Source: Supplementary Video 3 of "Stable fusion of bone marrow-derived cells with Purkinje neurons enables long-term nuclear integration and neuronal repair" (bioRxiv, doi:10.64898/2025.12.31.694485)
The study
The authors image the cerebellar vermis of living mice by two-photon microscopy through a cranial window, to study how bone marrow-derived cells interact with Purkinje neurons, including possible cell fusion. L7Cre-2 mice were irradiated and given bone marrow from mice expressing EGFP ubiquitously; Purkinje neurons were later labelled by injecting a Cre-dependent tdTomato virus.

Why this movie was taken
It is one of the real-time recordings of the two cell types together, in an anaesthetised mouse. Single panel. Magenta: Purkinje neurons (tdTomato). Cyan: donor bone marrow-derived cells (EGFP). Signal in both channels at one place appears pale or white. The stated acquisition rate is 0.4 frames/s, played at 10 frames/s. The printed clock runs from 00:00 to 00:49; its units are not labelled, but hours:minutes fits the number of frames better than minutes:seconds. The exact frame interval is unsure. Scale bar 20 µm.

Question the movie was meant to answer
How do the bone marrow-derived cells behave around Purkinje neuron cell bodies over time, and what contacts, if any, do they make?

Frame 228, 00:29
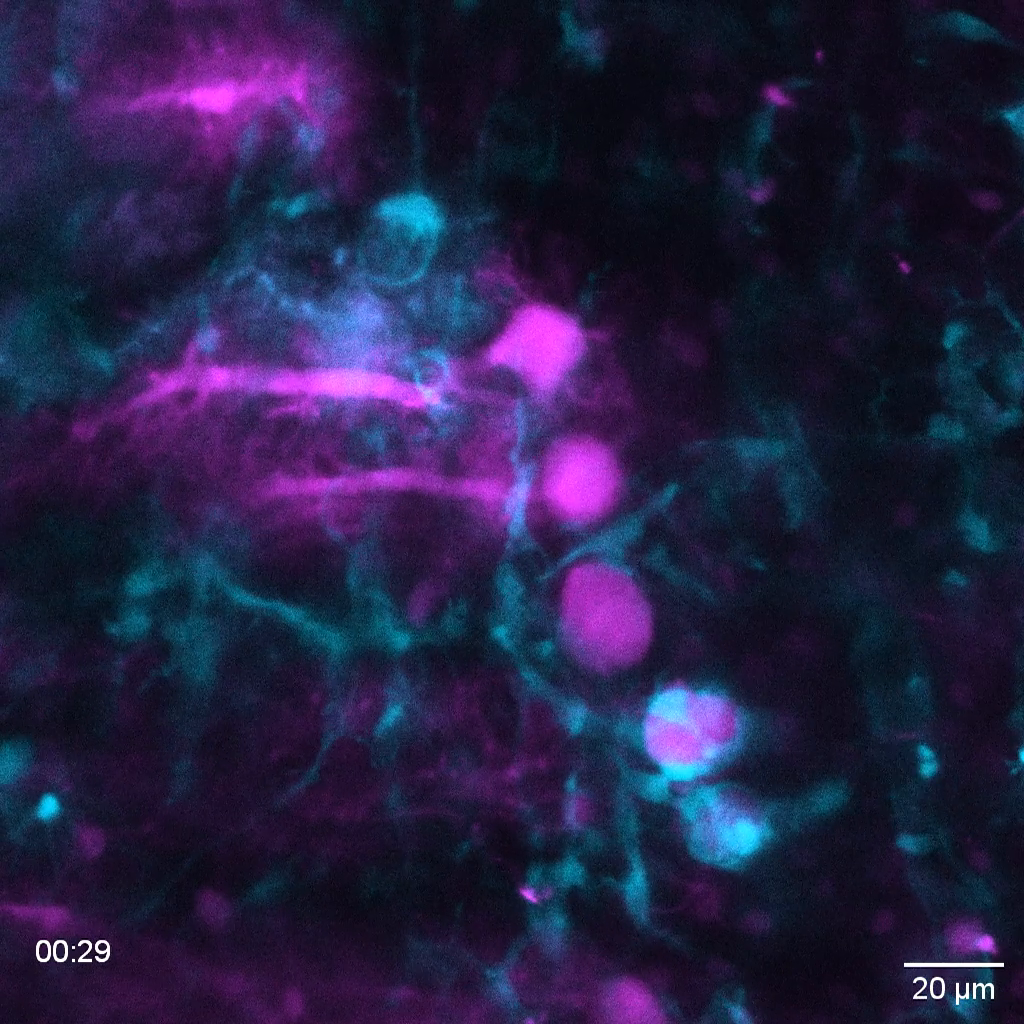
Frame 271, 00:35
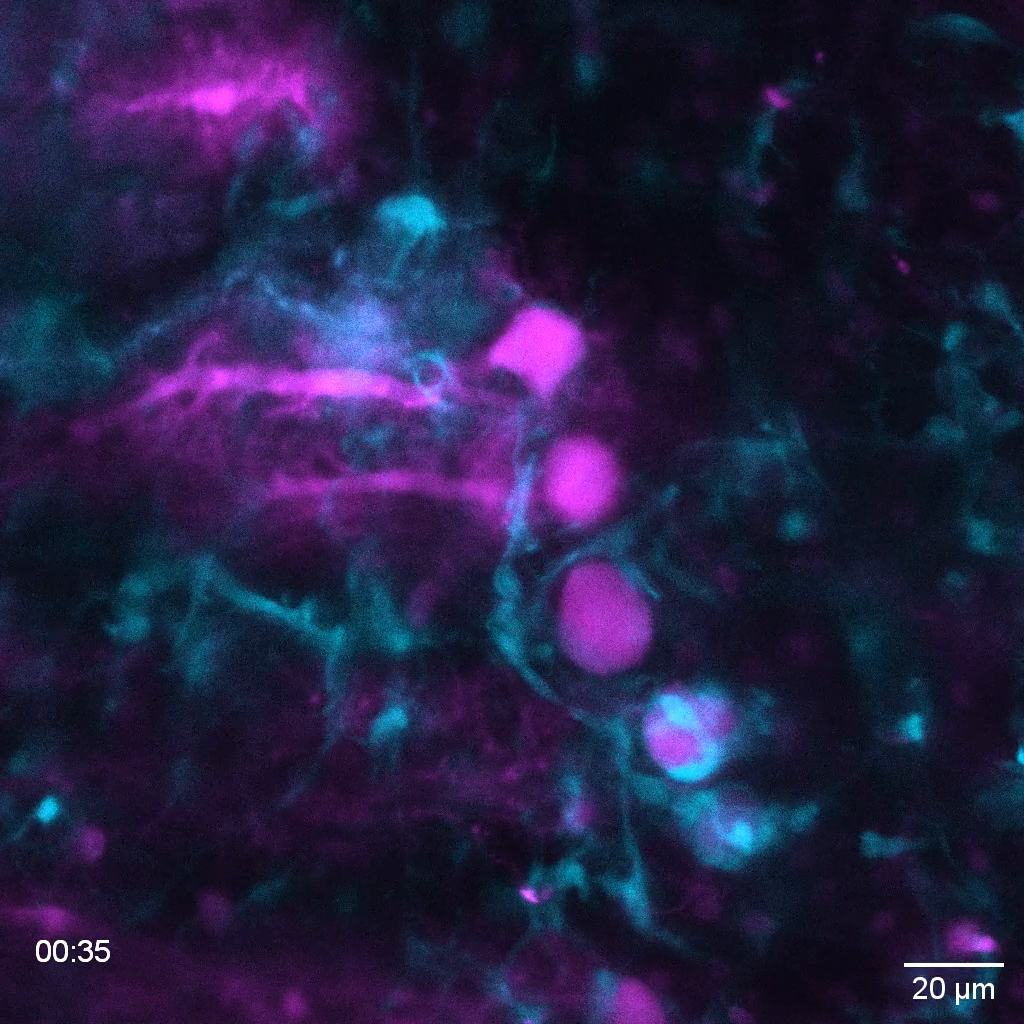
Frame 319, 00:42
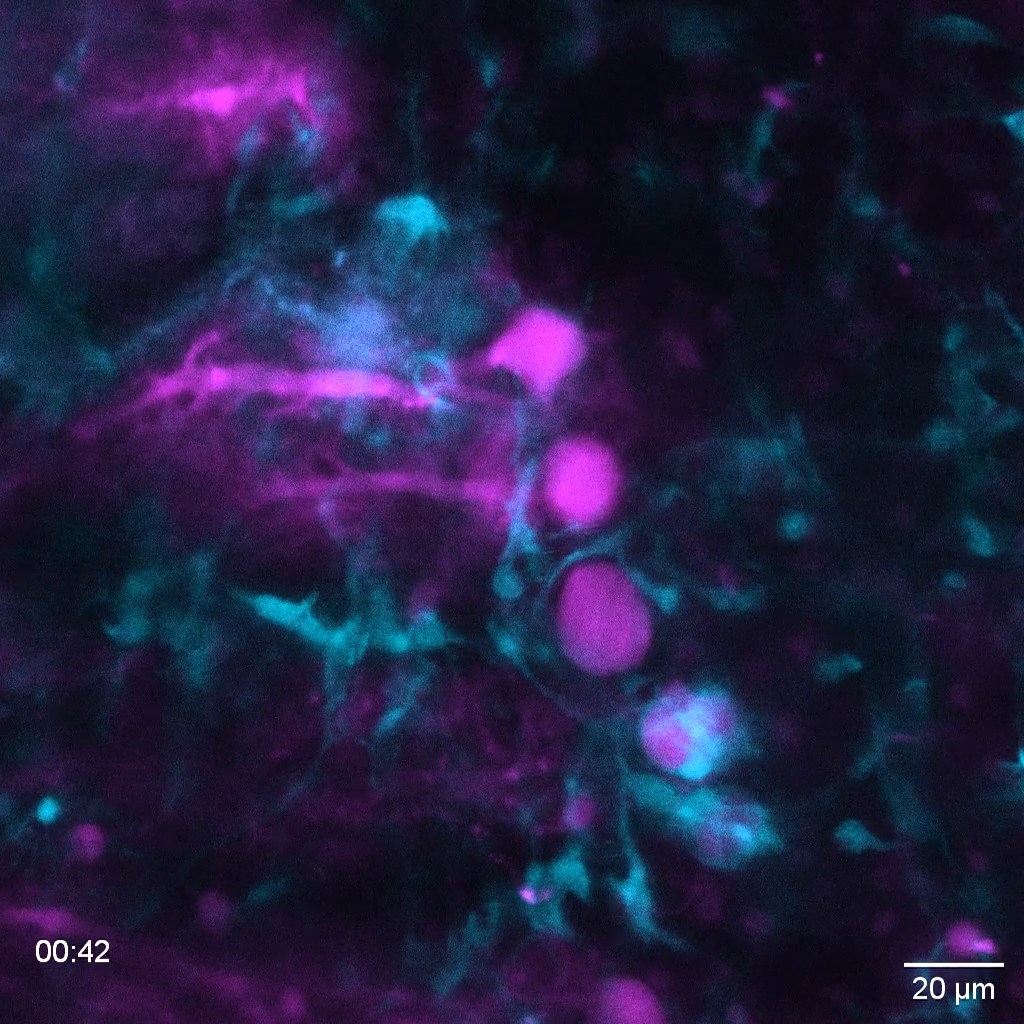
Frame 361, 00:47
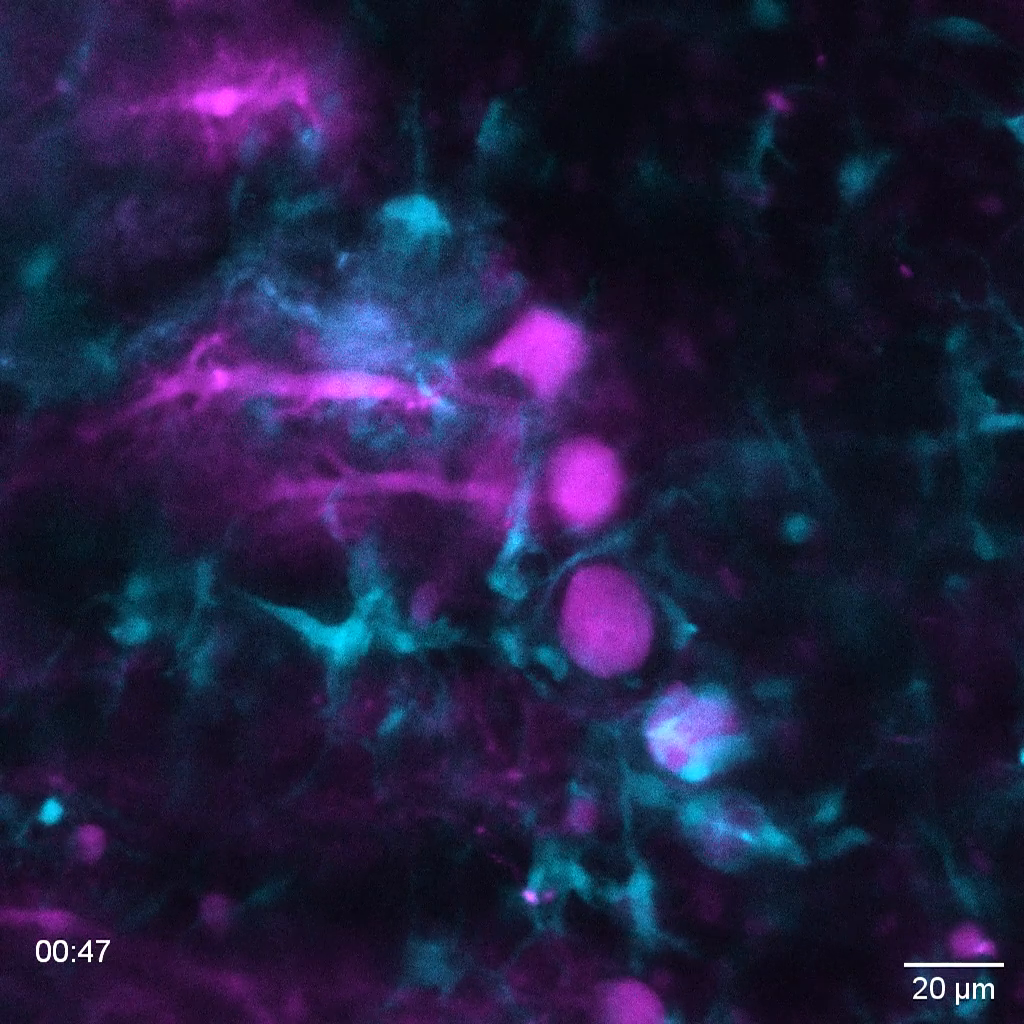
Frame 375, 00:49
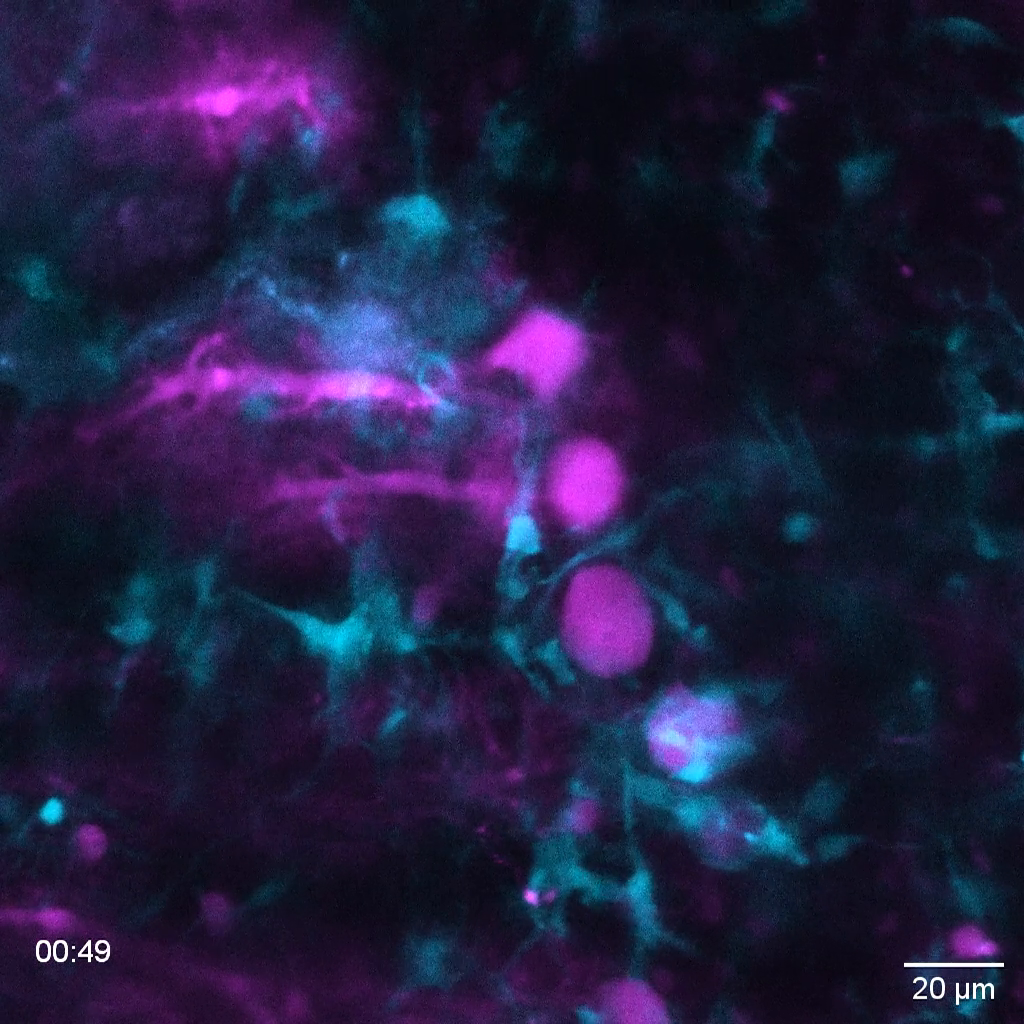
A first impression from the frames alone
Rounded tdTomato compartments are repeatedly re-partitioned by EGFP inside one Purkinje-sized body. Seen: a sharp-edged EGFP cap over tdTomato becomes two or three smooth, rounded tdTomato lobes separated by EGFP clefts (about frames 193-268). The clefts then broaden, one lobe shrinks to an island, and overlap increases late with a transient EGFP wedge (about frames 353-364). The whole body keeps its position and roughly 20 µm size. Established: freely diffusible EGFP and tdTomato sharing one cytoplasm should mix, not keep moving borders. Inference: either a macrophage holds neuronal material in large phagosome-like compartments, or donor folds move over or into a lobed soma. A less usual possibility is an early or incomplete hybrid with membrane-separated compartments, in which the late overlap is slow mixing. The background explains none of these. Focus drift through rounded lobes could produce part of the change.

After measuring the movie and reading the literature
Marrow-derived cells dent the neurons they wrap
A Purkinje-sized body that looks cut into separate red compartments by green marrow-derived cells is, in the single plane filmed, one continuous red mass whose edge is pushed in by about 3 µm next to a green bulge and then largely recovers.

Two limits come first. The movie is one optical plane with no membrane, nuclear or viability marker, so whether a green fold lies outside or inside a body cannot be tested here. And counting red pieces has only moderate power: it caught a synthetic split in 34-47% of images.

Within those limits, the shifting borders are real but the split is not seen. In the tdTomato channel alone the named body is one mass in 125 of 125 distinct images at 50-70% thresholds, and so is its enclosed neighbour. The lobes appear where EGFP folds cross. Under the strongest fold in frames 193-268 red dips by a median 21% against the mean of both sides and 11% against the dimmer side: a groove or partial overlap, not a gap.

Video 1 gives one comparison. An EGFP cell crosses a Purkinje soma, looks for a while like an inclusion, and leaves. Red beneath falls only to 0.91-0.96. The late wedge in our body is similar, with red at 0.94-1.03 of its start. The earlier clefts are deeper, so overlay alone does not explain them.

Some folds coincide with true deformation. Around frame 184 an EGFP bulge appears at the lower left and the red edge moves in by 3.3 µm; by frame 226 it is within 0.4 µm of its start, while the opposite edge stays within 0.4 µm. For this check I scanned the whole outline of four cells. Inward shifts above 1.5 µm that recover number two in the named body and three in its enclosed neighbour, and none in two neighbouring somas. EGFP clearly rises and falls in four of the five; I drop the fifth. So 4 events in 2 of 2 enclosed bodies, in one movie. Pressing by the wrapping cell is my inference.

Evidence against a simple story: both enclosed bodies fade by 37% and 47%, more than three neighbours; the right edge also moves in by up to 1.7 µm later; one neighbour shows a weaker edge-EGFP correlation, -0.29. Early engulfment, focus change or bleaching could contribute. Incomplete fusion is not excluded, but nothing measured calls for it.

Fig. 2A prints this body as sustained envelopment, without discussing lobes or dents. The nearest known work is reversible envelopment of neurons by reactive microglia in prion-infected slices. What is left is a measured, recovering deformation in a living mouse, and a caution: single-plane merged colours can imitate compartments. A fast z-stack would decide.

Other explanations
1. Whole-soma or early engulfment, with phagosome-like pieces (about 12%). For: both enclosed bodies fade (37%, 47%). No dendrite is seen leaving the named body, but one plane cannot show its absence. Against: red in one piece in 125/125, size held, dents recover. Engulfment of the whole soma as one piece is not excluded.
2. Early or incomplete hybrid with membrane compartments and slow mixing (about 3%). For: red/EGFP anticorrelation vanishes late. Against: that change is a local wedge over nearly unchanged red; fused cells in Fig. 2B are evenly white.
3. Focus drift alone (about 5%). For: lateral drift, a control soma's outline area falling about 25%, and the late inward shift of the right edge. Against: dents are local, recover, follow EGFP and are absent in two neighbours.
4. Display or bleed-through: blue saturates and intensities are display values; colours unmix well (blue 97% explained). May add to small red dips; unlikely to explain a 68% local fall.

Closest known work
NEAREST: PMC12782555 (opened, passages): reactive microglia in slices of prion-infected mouse cortex make mobile, reversible partial or full envelopments of neuronal bodies. Same: moving, reversible envelopment. Differs: slices, disease, cortex; neurons shown by nuclei in the videos. Left as new: measured, largely recovering edge dents in 2 enclosed Purkinje-sized bodies of one living mouse.
PMC11601909 (opened, passages): fixed tissue, partial envelopment usually without full engulfment.
PMC10198441 (opened, passages): living cerebellum; cites Stowell 2018 (not opened) for microglia wrapping Purkinje somas.
PMC4553390 (opened, passages): zebrafish microglia engulf dying neurons in phagosome-like structures; the engulfment rival.
PMC5954067 (search opening only): Purkinje fusion with marrow-derived cells.

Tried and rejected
Separate red compartments: not supported. Late mixing: not the simplest reading. Main-body cleft numbers of checks: wrong centre columns, replaced by; the Video 1 measurement in a check is unaffected. Dent at frame 229: dropped, EGFP scarcely changes. Simple overlay for every fold: rejected, since clefts in 193-268 and the dents displace more red than the passing cell. EGFP centroid angle: mixes cap and cleft, unused. Speeds: time base contradictory.

